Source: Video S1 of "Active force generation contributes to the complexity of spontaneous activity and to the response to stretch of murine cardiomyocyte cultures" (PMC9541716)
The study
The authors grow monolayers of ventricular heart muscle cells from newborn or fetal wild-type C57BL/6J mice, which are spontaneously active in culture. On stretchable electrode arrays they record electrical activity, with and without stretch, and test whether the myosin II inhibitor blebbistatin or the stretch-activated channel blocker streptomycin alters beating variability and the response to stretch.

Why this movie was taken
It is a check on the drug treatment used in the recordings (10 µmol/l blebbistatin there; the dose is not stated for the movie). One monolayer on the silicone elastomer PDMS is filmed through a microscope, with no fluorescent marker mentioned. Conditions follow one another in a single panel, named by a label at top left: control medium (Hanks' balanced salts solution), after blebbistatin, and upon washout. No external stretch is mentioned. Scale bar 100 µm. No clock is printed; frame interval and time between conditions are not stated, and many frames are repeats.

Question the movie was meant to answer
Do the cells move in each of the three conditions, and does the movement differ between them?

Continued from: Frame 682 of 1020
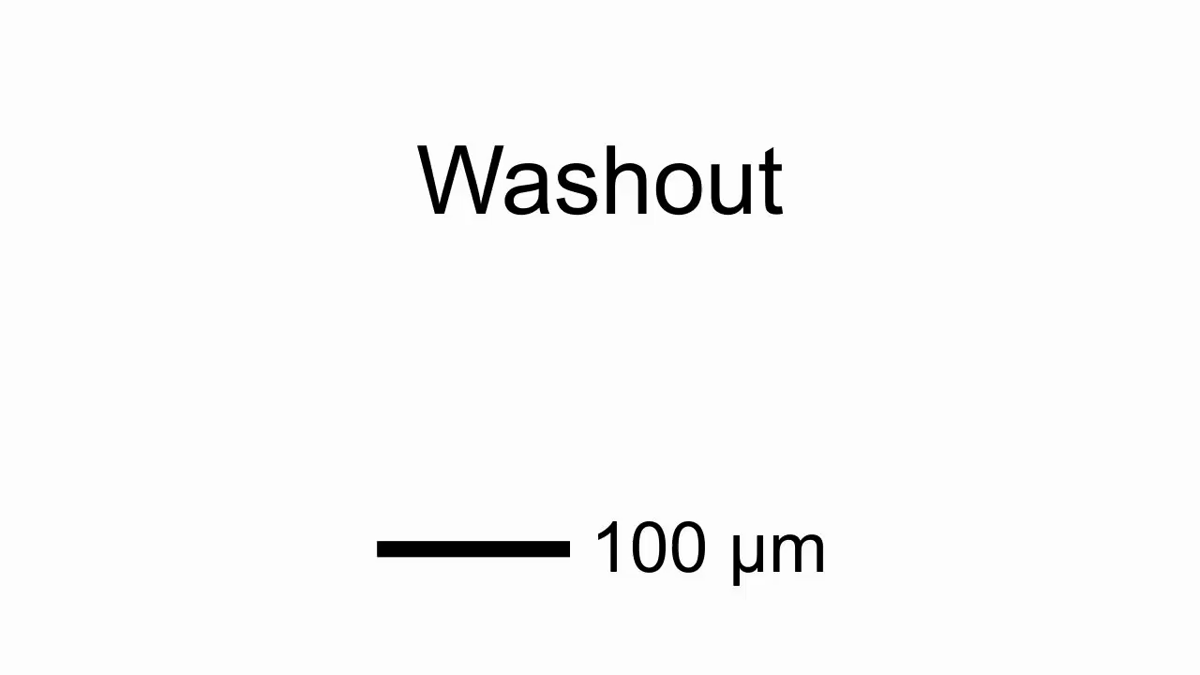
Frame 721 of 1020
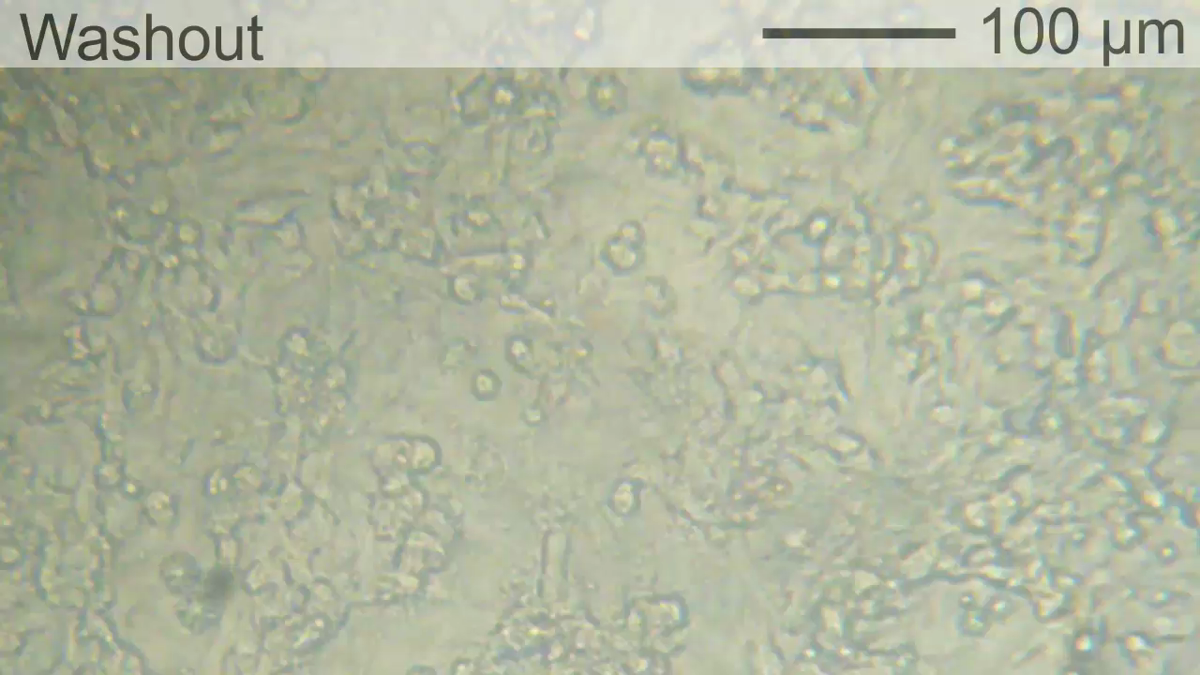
The heart cells come back into view in washout solution as a spread, attached layer, so drug exposure and the fluid change have not stripped it from the silicone. Many rounded cells still sit singly or in pairs on the flat areas after the exchange, which suggests that they adhere to the layer rather than lie loose on it. If so, a beating neighbour could carry them, making them useful markers of displacement.

Washout also tests for hidden injury. Blebbistatin can mask calcium overload, because calcium may rise while myosin cannot respond; once the drug leaves, such cells would be expected to shorten and stay short. I see no widespread contracture or tearing between clusters and flat cells, which argues against severe overload, unless enough drug remains to hide it.

This first view cannot show twitching. It gives only a reference position, possibly one phase of a beat, so recovery of contraction remains undecided.

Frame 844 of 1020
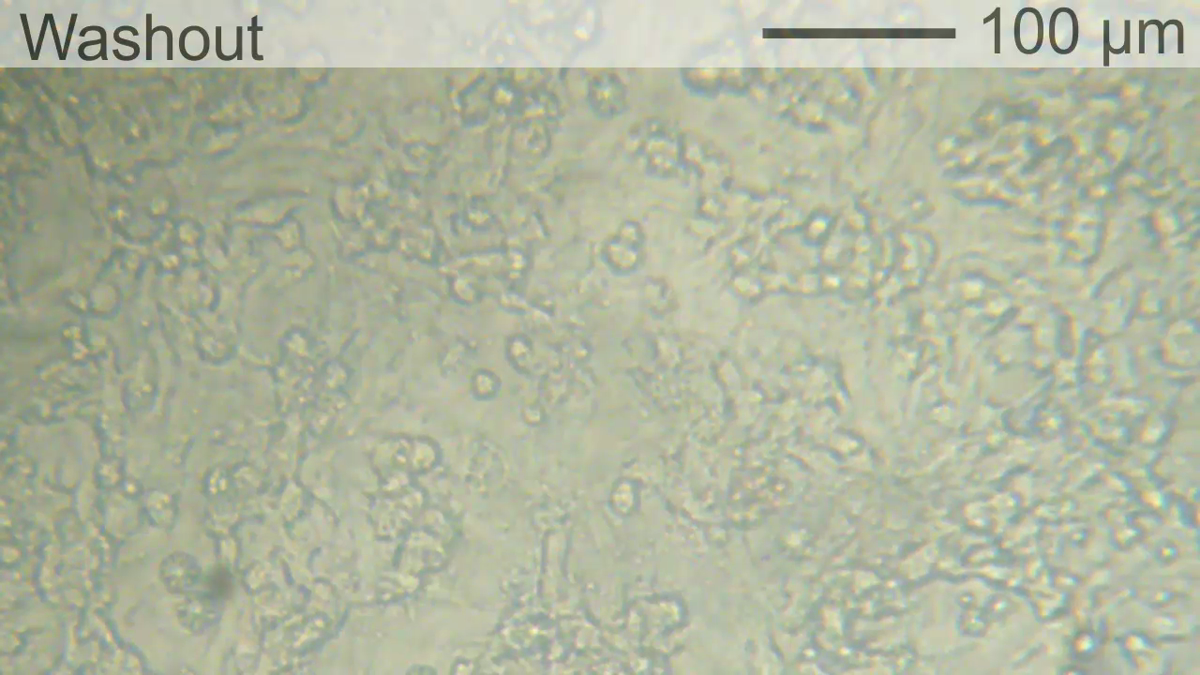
The heart cells have not recovered their control beat in this part of washout. The rounded cells riding on the sheet, which a strong pull should carry, hold their spacing to each other and to the clusters. Only a faint movement of the original beating groups remains, about a tenth of its control size and no larger than in blebbistatin. It recurs about every 14 frames and is shared across the field, so it is probably the same residual twitch.

The pattern points away from quiet pacemaking as the main reason for the stillness: if the cells are still being triggered in rhythm, it is force that is missing. Retained blebbistatin is the simplest explanation. The drug clings to surfaces and is difficult to remove completely (PMC4886532), and in rabbit hearts reversal was verified after about an hour of washout (PMC7264405); the time allowed here is not stated. Injury to the filaments or their calcium supply would look similar.

No delayed contracture appears that would expose calcium overload as drug leaves, though retained drug could hide it.

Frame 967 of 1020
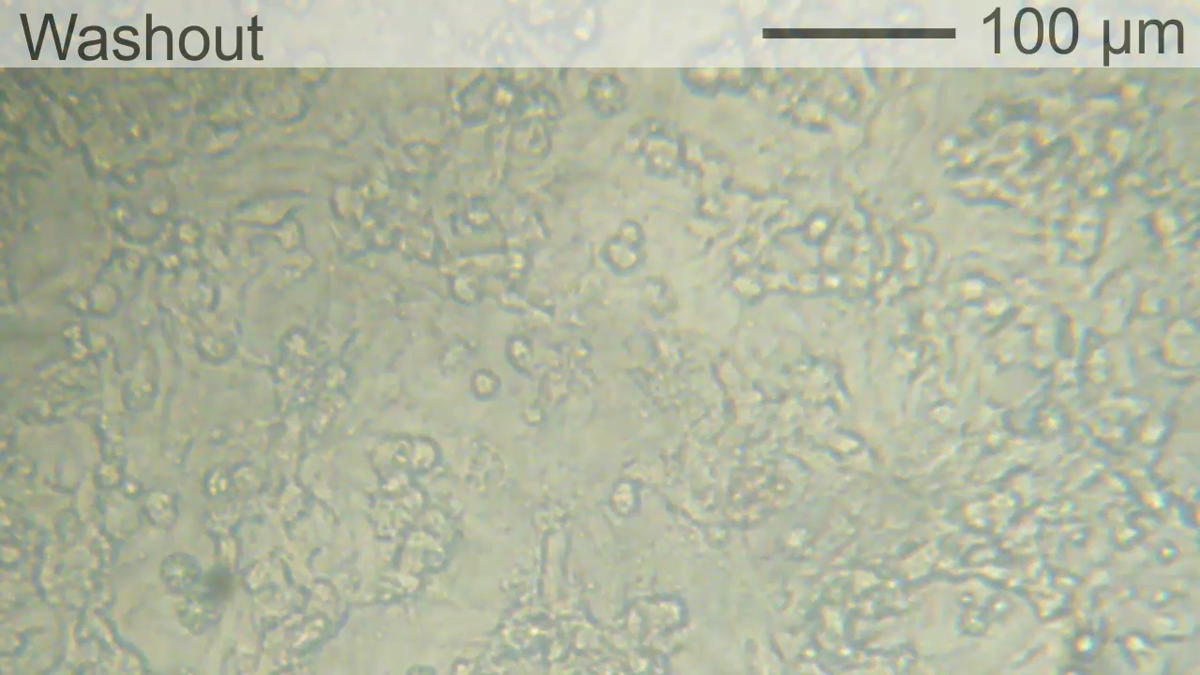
The heart cells remain attached in washout and their beat stays suppressed. About eight more of the faint shared movements pass, still near a tenth of control size, with no sign of growing. In the dense region, the folded clusters, the rounded cells and the flat cells along their border keep their spacing to the eye.

That border is a sensitive place to look: in a coupled sheet where all cells shorten together, neighbours pull against each other and develop tension with little movement, so displacement should be largest where strong cells meet compliant ones. In principle a sheet could develop force almost isometrically and hardly move. The control period argues against that here, because the same sheet in the same arrangement moved about ten times as far when it beat. Reduced force is therefore the likelier reading, unless the substrate or adhesions stiffened.

If drug were leaving myosin quickly, each beat should pull further than the last. The flat trend suggests that little is being released on this time scale, or that something other than the drug limits force. The cells also show no late contracture or detachment, so the sheet has apparently tolerated drug and washout structurally.

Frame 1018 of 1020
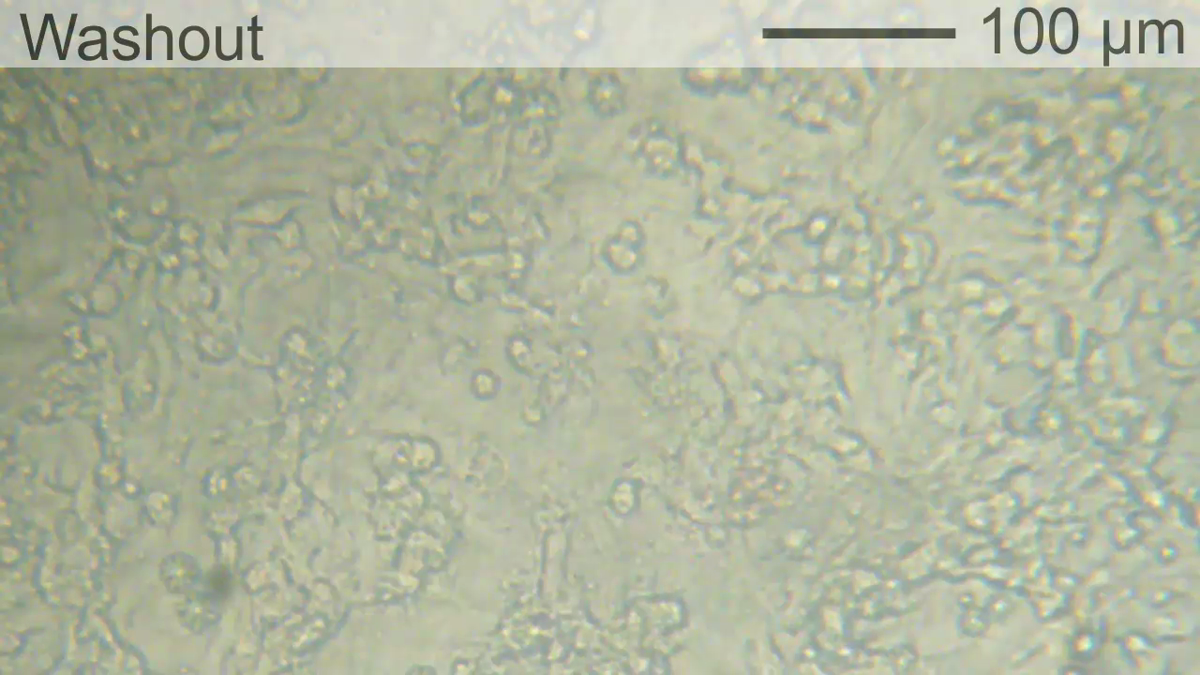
The heart cells end the washout period attached, with only the faint remnant of their beat and no return toward control. Around the sparse central region, the isolated rounded cell keeps its distance from the small cluster beside it, and the elongated cell below keeps its length. About four more of the tiny shared movements occur, spaced as before.

The movie's question can be answered for movement. The cells beat clearly in control, nearly stop in blebbistatin, and remain nearly stopped in washout as filmed. The loss of motion fits myosin block, and the small twitch left behind suggests that excitation and calcium release continue. Reversibility is not shown: retained drug is likely, but without recovery, injury or a change with time cannot be excluded.

Structure has held, with no visible contracture or wholesale detachment in any condition. The slower rhythm persists after the rinse, so it too failed to return to its control pace. Longer washout, with a time-matched vehicle and a voltage or calcium signal, would separate remaining drug from lost excitability or damaged filaments.

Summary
Mouse ventricular muscle cells form a coupled but uneven sheet on silicone, with thick, folded clusters between flat cells. In such cultures generally, spontaneous action potentials trigger calcium release, and myosin II pulls on actin to shorten each cell. Blebbistatin blocks the force-producing step and largely spares excitation.

In control (frames 41–339) the sheet beats about 30 times, roughly once every 10 frames. Cell groups across the field draw inward together by about half a micrometre, up to a micrometre or more, and recoil fully, while the areas between them are stretched. After a cut of unstated length, contraction in blebbistatin (381–679) falls to roughly a tenth of that size and is invisible to the casual eye. After a second title, washout (721–1019) looks the same, with no recovery.

The layout is stable within each clip but not across the first cut: rounded cells appear, clusters shift slightly and some fine lines fade. These differences largely remain in washout. No wholesale detachment or contracture is visible.

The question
Yes, the movement differs. The cells move rhythmically in control and nearly stop in blebbistatin, which fits myosin block. They do not regain their control movement in washout as filmed, so reversibility is not shown. Retained drug is likely, because blebbistatin sticks to surfaces and is difficult to wash out completely (PMC4886532), but injury or elapsed time is not excluded.

Block is probably incomplete. In both later conditions a faint movement, about 0.05 µm on average, recurs every 14–15 frames in the same groups and directions as the control beat. It is close to the video's limit, so its size is approximate. The cuts, the unknown times and the lack of a vehicle control limit how firmly the loss can be credited to the drug.

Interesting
First, the residual twitch suggests that excitation and calcium release continue while most force is blocked. I am fairly sure that the movement is real, because its pattern matches the control contraction, and less sure of its size. Voltage or calcium imaging alongside uncompressed video would test it.

Second, the rhythm is slower in blebbistatin and washout, by about a third, if all clips play at the same speed. Lost tugging on stretch-sensitive channels could slow pacemaking, but so could a direct drug effect, cooling or time. My confidence in any one cause is low. Repeating the recording at fixed temperature with time-matched vehicle, and with streptomycin, would help separate these.

Third, two granular, rounded cells about 20 µm across sit in blebbistatin and washout where control shows a smooth, flat patch. They may be injured cells or cells that drifted in and settled. I am sure of their appearance but not of its cause. Filming through the solution change with a viability dye would test this.

